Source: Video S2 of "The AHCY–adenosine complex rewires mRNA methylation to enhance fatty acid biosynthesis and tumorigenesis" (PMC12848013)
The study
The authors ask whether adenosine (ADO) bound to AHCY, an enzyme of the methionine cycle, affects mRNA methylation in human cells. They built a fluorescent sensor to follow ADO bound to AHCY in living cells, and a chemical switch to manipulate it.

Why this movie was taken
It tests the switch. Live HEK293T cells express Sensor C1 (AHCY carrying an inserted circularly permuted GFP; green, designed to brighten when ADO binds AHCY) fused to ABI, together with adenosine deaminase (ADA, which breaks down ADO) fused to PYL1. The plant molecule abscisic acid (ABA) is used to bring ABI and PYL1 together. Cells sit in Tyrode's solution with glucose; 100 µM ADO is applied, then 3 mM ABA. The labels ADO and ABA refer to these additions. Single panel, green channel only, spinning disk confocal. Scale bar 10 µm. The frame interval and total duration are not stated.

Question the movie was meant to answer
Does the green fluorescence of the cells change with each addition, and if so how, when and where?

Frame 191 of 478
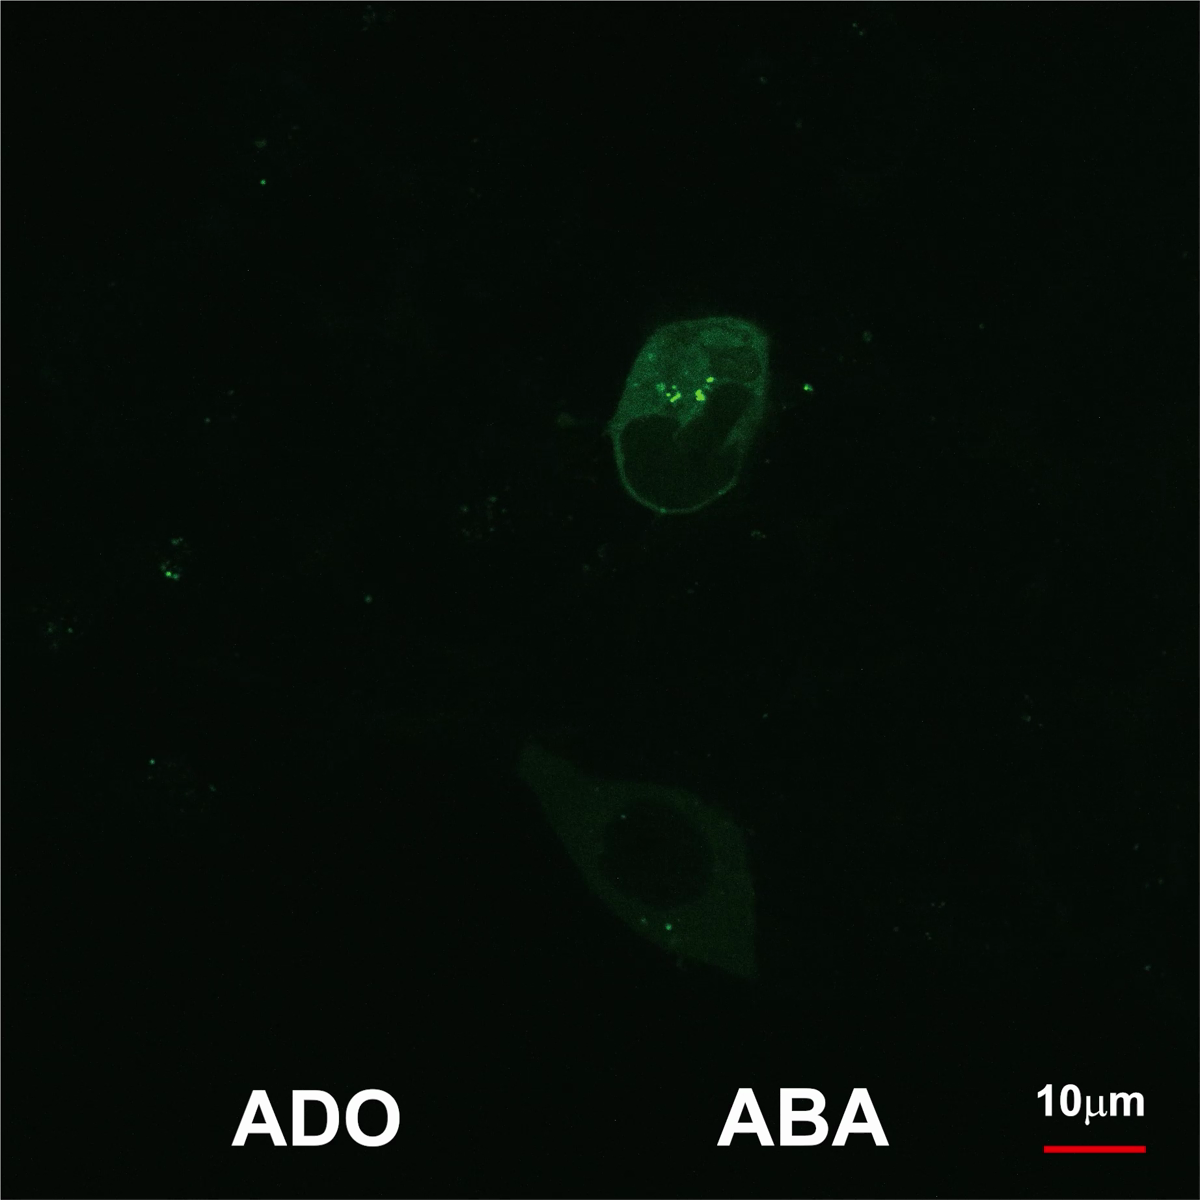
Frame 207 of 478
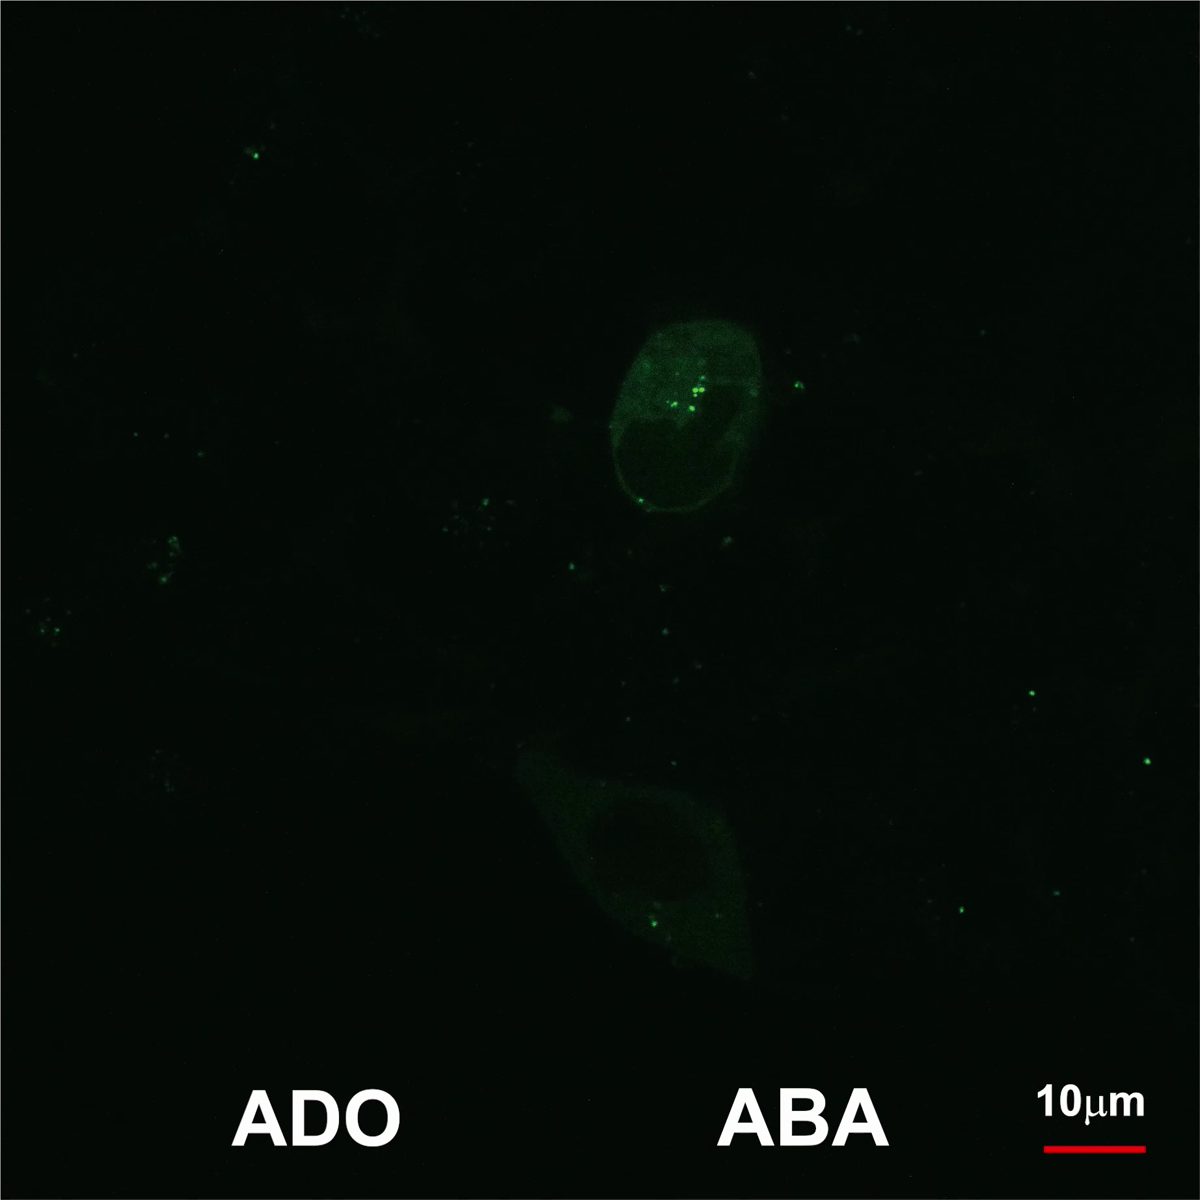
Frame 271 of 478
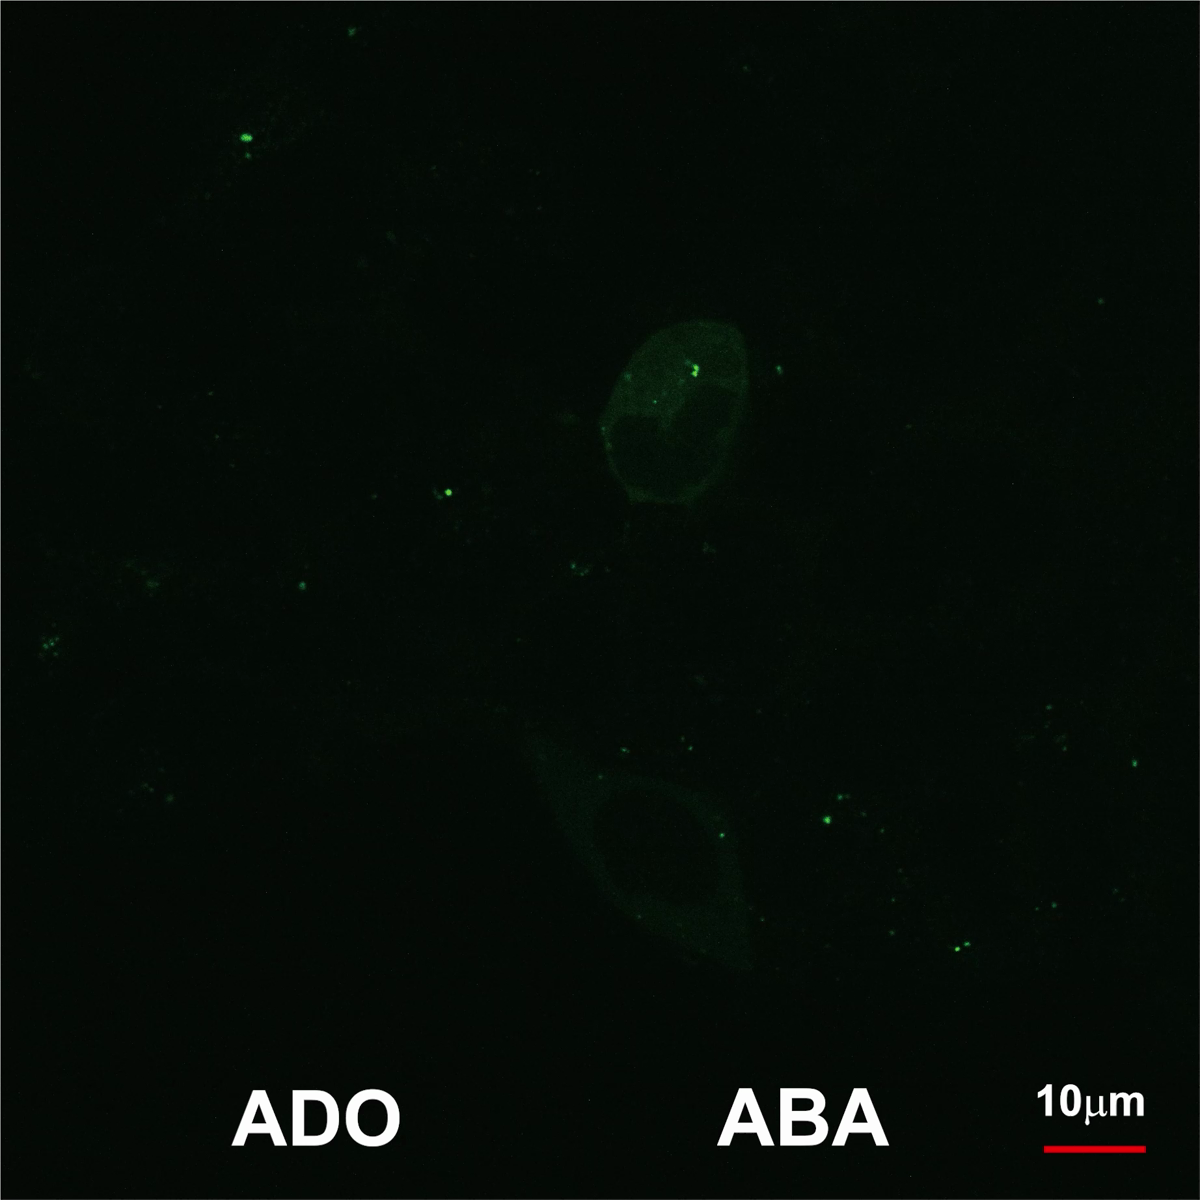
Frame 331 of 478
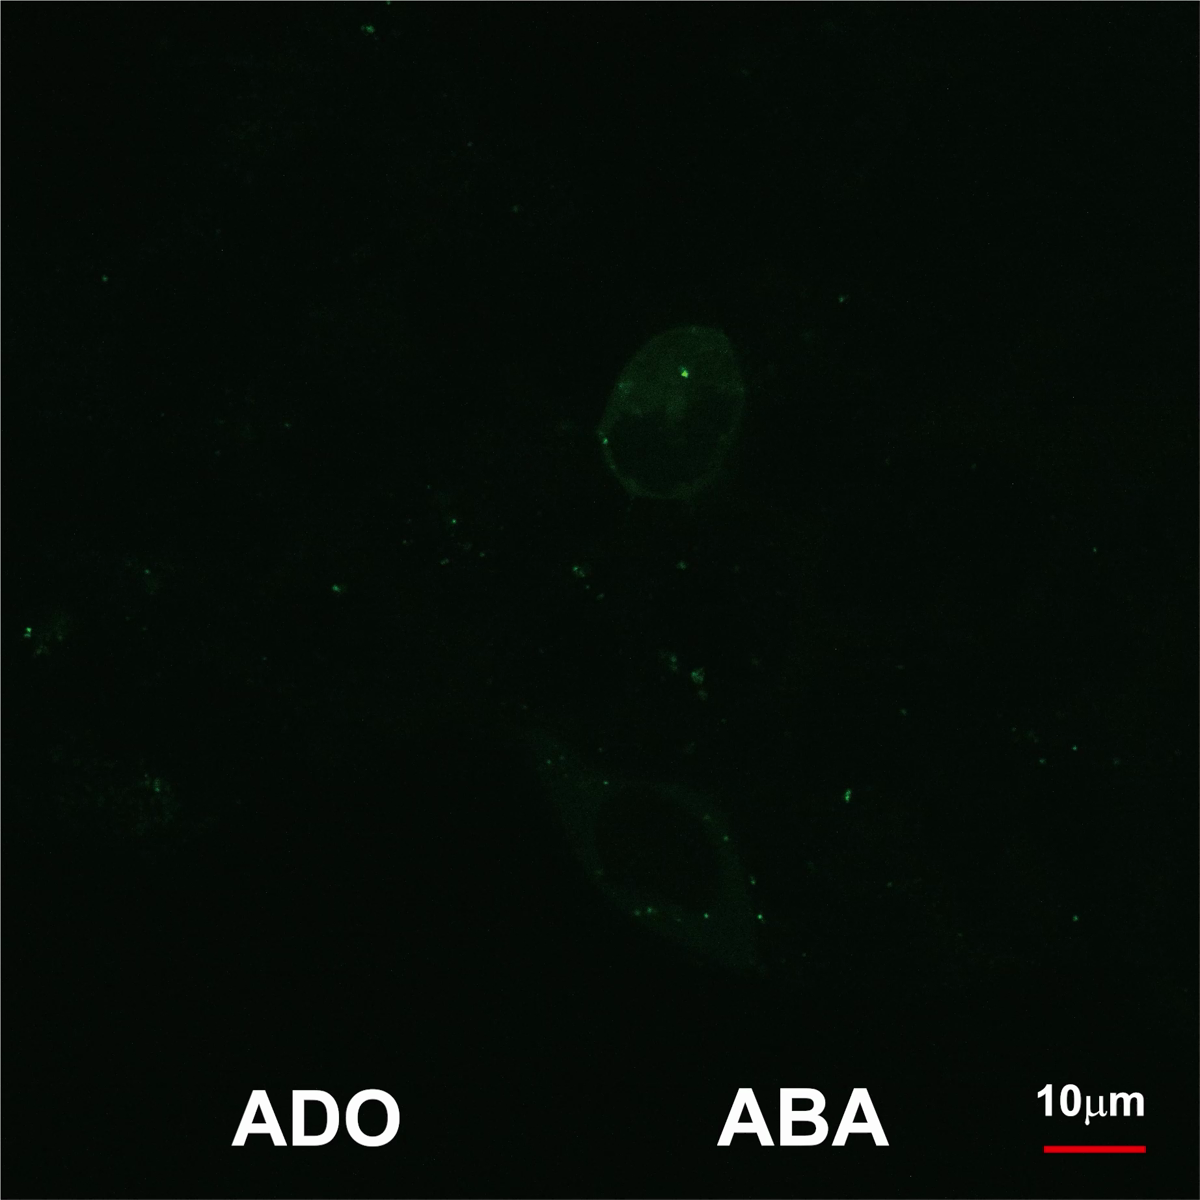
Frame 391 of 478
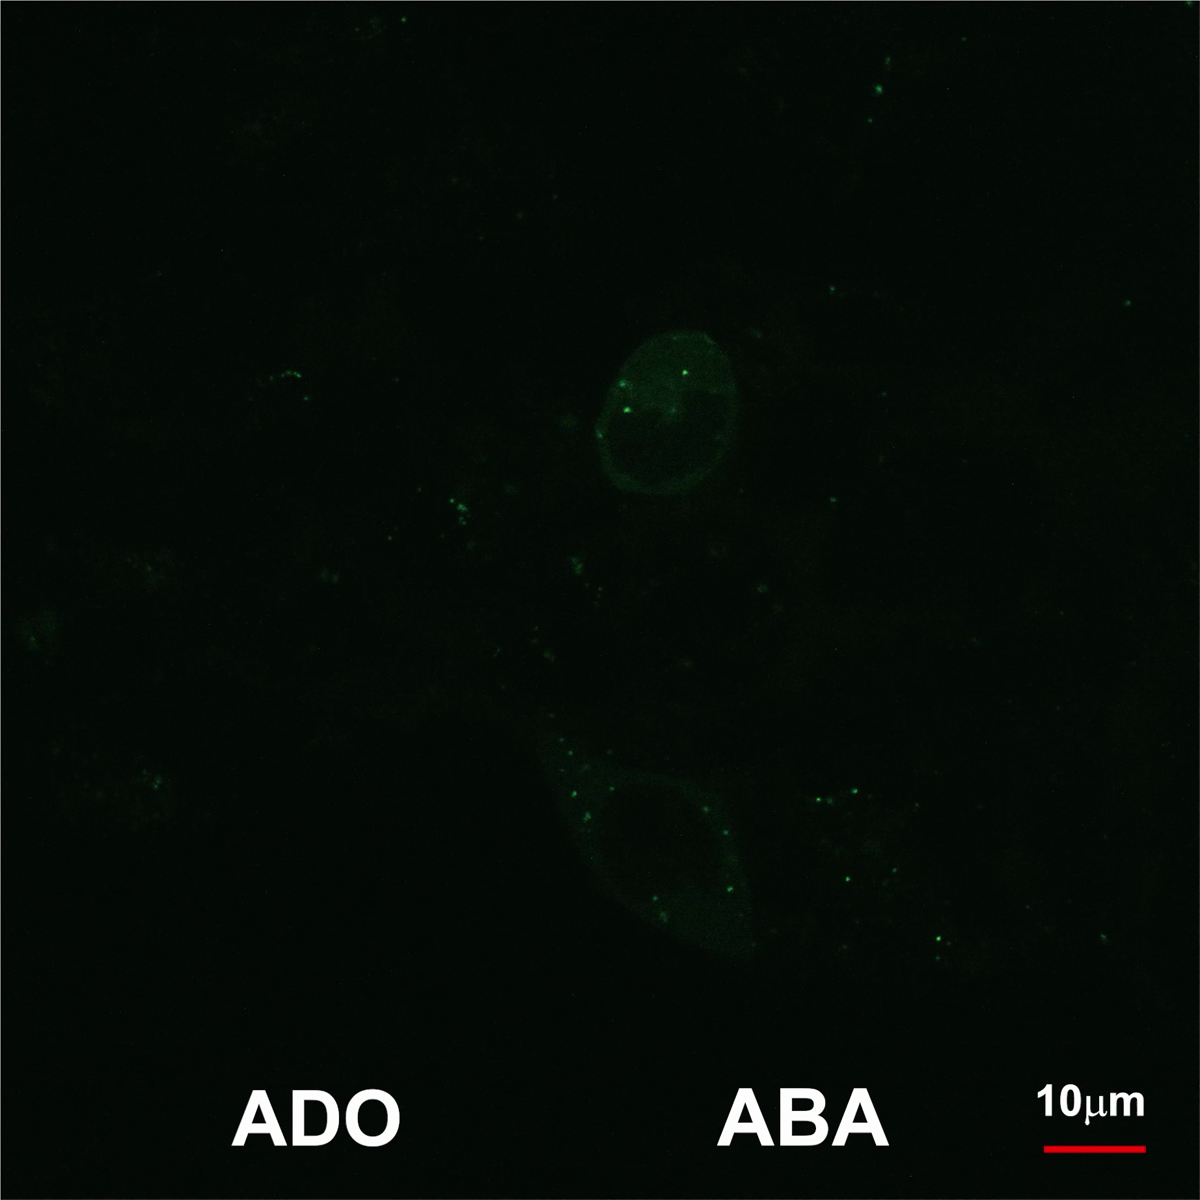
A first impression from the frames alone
After ABA the rounder cell's sensor falls well below its own pre-ADO level, while the spindle-shaped cell stops near its own. Seen: the rounder cell is already about a fifth below its starting signal at frame 207, a little over half of it by frame 271, and about a third at the end. The spindle-shaped cell ends only about a tenth below its start. Known: removing added ADO alone should return the sensor to rest, not below it. Inference: the rounder cell's AHCY may have carried endogenous ADO at rest, which docked ADA strips away. That would make resting AHCY occupancy differ between cells and make the switch act on endogenous as well as added ADO. Acidification by ABA, loss of sensor, or shape and focus change could produce the same difference, and only two cells are seen.

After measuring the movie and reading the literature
Switch chemical dims sensor below its resting level
After the switch chemical ABA, one bright cell fades to about a quarter of its starting glow while its single dim neighbour fades much less; the paper's own graph already shows the average fall below rest, and because another adenosine sensor does the same, a side effect on the fluorescent protein is a serious untested alternative to loss of natural adenosine.

No movie gives ABA alone, an inactive deaminase, a non-binding sensor, a pH readout or a reference protein, so the cause cannot be tested here. What can be tested is whether the cells behave as described, and they do. Of two cells, the rounder one brightens about 1.6-fold with adenosine, drops below its own start between frames 206 and 222, stands at 0.54 at frame 270 and ends at 0.25. The spindle cell also brightens about 1.5-fold and ends at 0.80; counting a fixed number of pixels gives 0.25 and 0.79, and percentiles give 0.90 for the spindle cell.

The contrast has limits. The spindle cell's nucleus ends at 0.60 and its summed signal at 0.52, as it thins; the rounder cell shrinks by 38%. The baseline is essentially one image. A display floor alone does not explain the gap, because the rounder cell's equally dim nucleus falls to 0.22.

The fall below rest is already plotted. Fig. 3d goes to about -0.6 and Fig. 3c shows this cell, although the text says only that the response decreased progressively. Only the difference between two cells is unreported.

The first reader proposed that docked deaminase strips natural adenosine from AHCY. Against this, both cells gain equally from added adenosine, which unequal resting occupancy should prevent. And GRABAdo.1, a surface receptor sensor whose adenosine site faces outward, follows a similar course: 30 of 30 objects in Video S3 fall below half of rest. For it, the paper cites high AHCY-adenosine affinity, although the one constant shown is 91 uM for a mutant, and in Video S3 objects with smaller adenosine gains end slightly lower (rho 0.36, p 0.049), a correlation that shared denominators and clipping could also make.

What the two sensors share is cpEGFP and 3 mM of a weak acid. If not neutralised, it would take 10 mM HEPES to about pH 6.5-6.8 (calculation), and cpFP sensors are pH sensitive. Elsewhere ABA pairing acts in minutes with an EC50 near 31 uM. But acid is unmeasured, the fall is slow, and cells in one bath diverge: the rounder one was already declining from frame 158 to 206 while the spindle one was not. GRABAdo.1 also lost about half its signal before ABA. Sensor loss or ill health therefore remains a real rival, especially for the shrinking rounder cell after frame 398.

Verdict: the observation is real in one of two cells, its average form is in the source paper, and the proposed cause is not supported. The useful point is narrow: in the figures I opened, the switch's fluorescence readout lacks the inactive-deaminase control that the authors used for methylation.

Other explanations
A. First reader's: docked ADA strips endogenous ADO, more in the rounder cell (about 12%). For: direction; ADA-PYL1 pulls down with AHCY-ABI under ABA (Fig. 3b); AHCY makes ADO; the paper cites a 1978 report of high AHCY-ADO affinity; in Video S3 objects with smaller ADO gain end lower (rho 0.36, p 0.049), as occupancy would predict, though ratio sharing a denominator, saturation and black clipping can give the same. Against: the two cells here gain equally with ADO (1.60 and 1.53; 1.65 and 1.63), whereas unequal resting occupancy should give unequal gains; GRABAdo.1 behaves alike. The only constant shown, 91 uM for K426R, argues for low occupancy but conflicts with the cited high affinity, and Sensor C1's own affinity is not in what I read, so it carries little weight.
B. Bleaching, leakage, sensor loss or dying cells (about 25% as main cause). For: rounder cell shrinks 38% and fades from 15.4 to 8.6 over frames 398-478; granules accumulate; pre-ABA decline in Video S3. Against: steep step in both cells between 206 and 222; similar average curves for two sensors.
C. Focus or flattening (contributor). For: spindle nucleus 7.6k to 14.0k px while cytosol area halves. Against: rounder nucleus and cytosol fall alike; cannot alone give fourfold.
D. Display floor or autofluorescence in the dim cell (contributor). For: only about 6 counts. Against: rounder nucleus control; a constant large enough (about 5 of 7 counts) would not fit the spindle cell's normal ADO gain. Cell-specific rising autofluorescence not excluded.
E. Different ADA-PYL1 level per cell: no ADA channel, untestable.

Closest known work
PMC12848013 (source, opened): nearest. Same average fall below rest with Sensor C1 and GRABAdo.1, plotted but not interpreted. Left as new: only the contrast between two cells of one movie, cause unknown.
PMC6747460 (opened, passages): cpFP review; same kind of confound, pH shifts read as signal; no ABA.
PMC11126915 (opened, passages): iATPSnFR2, cpGFP sensor with different free and bound pKa; no ABA.
PMC8709788 (opened, passages): ABA/ABI-PYL works in minutes, ABA EC50 about 31 uM in a reporter assay and limited permeability presumed; about 100-fold below 3 mM; no sub-baseline sensor loss.
PMC6143609 (opened, passages): AHCY silencing lowers cell adenosine; supports AHCY-made ADO, not single-cell occupancy.
Searches returned no report of ABA dimming a cpGFP sensor below rest; they match titles and abstracts of open papers only.

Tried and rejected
Floor as sole cause of the contrast (rounder nucleus falls to 0.22). Saturation in the rounder cell (none). A check spindle masks lost part of the cell, so that integrated series was dropped. Brightness-dependent fall in Video S3: not found (rho -0.16). First Video S3 tiling (73 of 76 tiles below 0.8) replaced by objects because cells cross tile borders; two tiles ended above 1. Low ratios in Video S3 remain approximate: black is clipped to 0 and bright pixels saturate after ADO. Video S1 falls from 15.6 to 6.1 before ADO in one cell, so it is a poor bleaching control. Printed stop codon as proof that the sensor lacks ABI: rejected as a likely typing error. The 91 uM affinity as strong evidence: downgraded because the text cites high affinity.

